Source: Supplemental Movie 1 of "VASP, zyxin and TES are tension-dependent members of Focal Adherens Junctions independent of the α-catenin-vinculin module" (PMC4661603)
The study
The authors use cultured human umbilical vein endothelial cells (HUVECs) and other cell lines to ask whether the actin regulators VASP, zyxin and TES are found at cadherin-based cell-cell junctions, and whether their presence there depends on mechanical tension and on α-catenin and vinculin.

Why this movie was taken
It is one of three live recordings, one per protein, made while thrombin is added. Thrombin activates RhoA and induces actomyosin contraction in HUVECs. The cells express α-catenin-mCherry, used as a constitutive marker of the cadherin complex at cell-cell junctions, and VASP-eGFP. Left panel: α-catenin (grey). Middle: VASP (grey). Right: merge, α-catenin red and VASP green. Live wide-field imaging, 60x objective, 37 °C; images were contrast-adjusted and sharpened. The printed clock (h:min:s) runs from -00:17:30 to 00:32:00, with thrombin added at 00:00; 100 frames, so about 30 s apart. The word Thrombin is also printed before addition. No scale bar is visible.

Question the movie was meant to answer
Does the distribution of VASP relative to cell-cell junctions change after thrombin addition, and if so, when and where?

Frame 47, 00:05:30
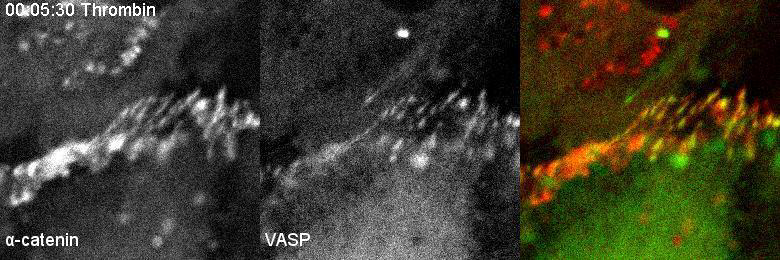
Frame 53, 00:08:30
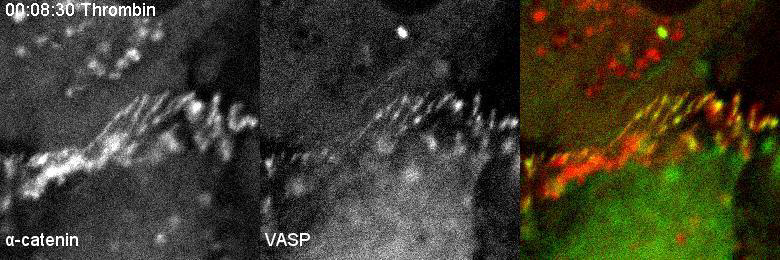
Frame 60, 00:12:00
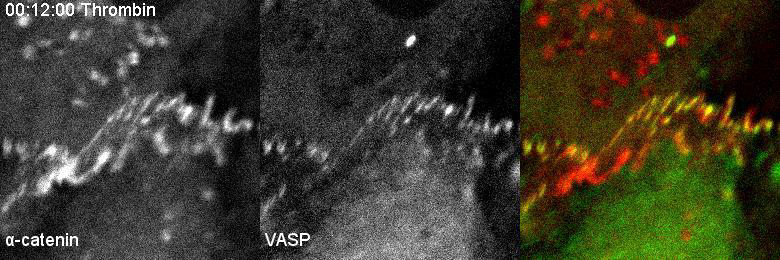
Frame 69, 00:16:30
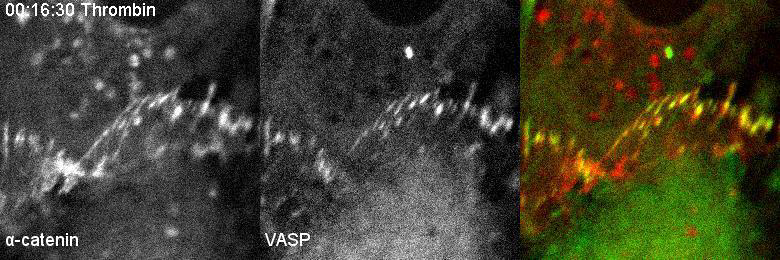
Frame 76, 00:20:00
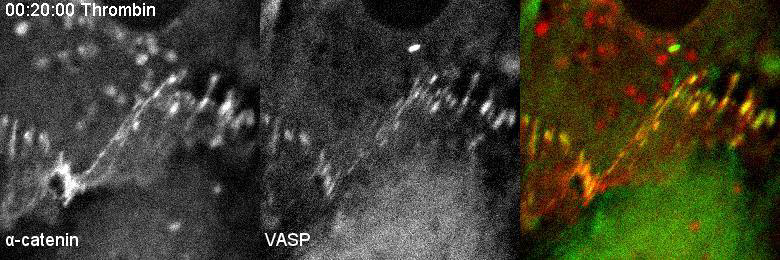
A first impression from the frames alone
Cadherin-rich plaque stays VASP-poor until it frays into fine strands. Seen: the plaque is among the brightest α-catenin structures at 05:30-12:00 yet carries only weak VASP, while thinner, dimmer neighbouring strands are strongly VASP-positive. As the plaque frays around 15:00-17:30, VASP streaks appear within it. Known: α-catenin needs load to expose its vinculin site, and vinculin can bind VASP. Inference: the local state of the cadherin complex, not its amount, sets VASP recruitment, so the plaque may be an unloaded reserve of complexes. Alternatives are stacked or folded membrane that concentrates α-catenin without actin, or overexpressed α-catenin exceeding the available binding partners.

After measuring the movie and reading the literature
Bright cadherin patch lacks VASP; strands have it
In one filmed junction after thrombin, a broad patch rich in the junction protein α-catenin holds much less of the actin regulator VASP than the thin strands beside it, a contrast the source paper already describes in general and shows for this very patch in a figure; whether the patch later turns into strands could not be settled.

What cannot be tested comes first: the movie has no actin, tension, vinculin or depth information, so why the plaque lacks VASP is inference. Everything about the plaque rests on one event.

Thrombin makes endothelial cells contract, and their contacts change into short bars pulled by radial actin bundles, the focal adherens junctions (FAJs). The first reader noticed a dense α-catenin plaque with little VASP next to thin strands with much VASP, and saw VASP appear as the plaque frayed.

The contrast is real in this junction. At equal α-catenin brightness the plaque region has less VASP than the strands in 14 of 14 frames (47-60), by a factor of two to four. Background choice, saturation and channel shift do not remove it. In a second VASP movie, one broad junction arm has less VASP than the punctate arm in 11 of 11 frames before Y-27632.

The time course differs from the reader's account. At 05:30 the region still has more VASP-rich than VASP-poor α-catenin; VASP then falls, and the region is clearly VASP-poor from about frame 50. Afterwards VASP-poor α-catenin shrinks from 172k to 52k units while VASP-rich α-catenin rises only from 75k to 98k. Followed by optical flow for six minutes, 3-16% of VASP-poor pixels end on a VASP streak, less than junction pixels in general (10-32%), and 20-60% stay VASP-poor. But the same tracking keeps only 21-56% of known streak pixels on streaks, so it cannot exclude fraying. My earlier fixed-position loss figures were inflated by movement, and I withdraw them. The streaks at 15:00-17:30 are continuous with a cluster already at the upper edge. The picture also breaks at thrombin addition, so the plaque's origin is not traced, and the field's mean VASP rises during the movie.

The source paper states the principle: VASP does not follow the cadherin profile, being high in FAJs and low in linear junctions. Figure 3B shows this plaque at ten minutes. Thus 'state, not amount' is in print, though after thrombin VASP still correlates weakly to moderately with α-catenin across the junction here (r 0.17-0.53). The proposed α-catenin-vinculin route is opposed by the authors' MDCK mutants; they propose an actin-side module.

VE-cadherin plaques at overlapping lamellipodia are also known. I judge this plaque to be a broad contact without radial pulling (about 65%). Only the ending of one plaque is unreported, and the evidence for it is thin. Interest is low.

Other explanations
(1) Opened α-catenin recruits vinculin, which brings VASP: about 5%. For: VASP can bind vinculin. Against: VASP reaches FAJs without vinculin binding and is lost when tension is removed although vinculin stays (MDCK cells, not HUVECs).
(2) Only stacked or folded membrane: about 10%. Stacking alone should leave the ratio unchanged, but it differs about fourfold at frame 57. Stacking may add brightness. No z-stack.
(3) Overexpressed α-catenin beyond its partners, or unequal expression by the two cells: about 10%. Against simple excess: VASP differs two- to fourfold at equal α-catenin. Unequal expression untested.
(4) Background, wide-field blur or display scaling: about 5%. Three background choices agree in sign; absolute ratios are not calibrated.
(5) An unloaded reserve that later becomes VASP-bearing strands: about 5% as main fate. Flow gives 3-16% on streaks, below the level for all junction pixels, but the control recovers only 21-56%, so it is not excluded.

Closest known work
Nearest: PMC4661603 (source, opened). Same: VASP does not follow cadherin amount; same field in Fig. 3B. Left as new: only the time course of one plaque.
PMC5738342 (opened in passages): VE-cadherin plaques at overlapping JAIL that cluster on retraction and join the junction; no VASP in the passages found, and not after thrombin. Its plaques are incorporated, which differs from net shrinkage here.
PMC7815704 (opened in passages): review of that plaque cycle.
PMC5219012 (opened in passages): review restating VASP, zyxin and TES at FAJs independently of α-catenin-vinculin.
PMC2845098 (opened in passages): discontinuous junctions on stress-fibre ends, reduced by Y-27632; no VASP data found.
PMC4947187 (opened in passages): pacsin2 at FAJs, not linear junctions; polarised VE-cadherin internalisation.
PMC8729784 (abstract only): α-catenin conformation stabilises junctions independently of vinculin.

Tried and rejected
Saturation, registration and background choice as causes of the contrast. Rise of the plaque ratio after frame 63 as proof of conversion: the mask shrinks from 1,384 px (frame 57) to about 500 and takes in the streak row.
Withdrawn from my first report: (a) 'conversion could cover at most 28%', since a net budget gives no cap; (b) '47-70% of VASP-poor pixels lost', largely movement at early starts by the flow test, and the range omitted 75% at frame 69; (c) a 'one-minute frame jump', which was wrong: the clock steps evenly, but the picture breaks between frames 35 and 36; (d) 'the plaque condenses from a sheet already present before thrombin', since that crosses the break; (e) 'mostly dismantled', now net shrinkage only.
A check returned nothing and was rerun as a check. Two searches for reticular junctions gave no direct hit.

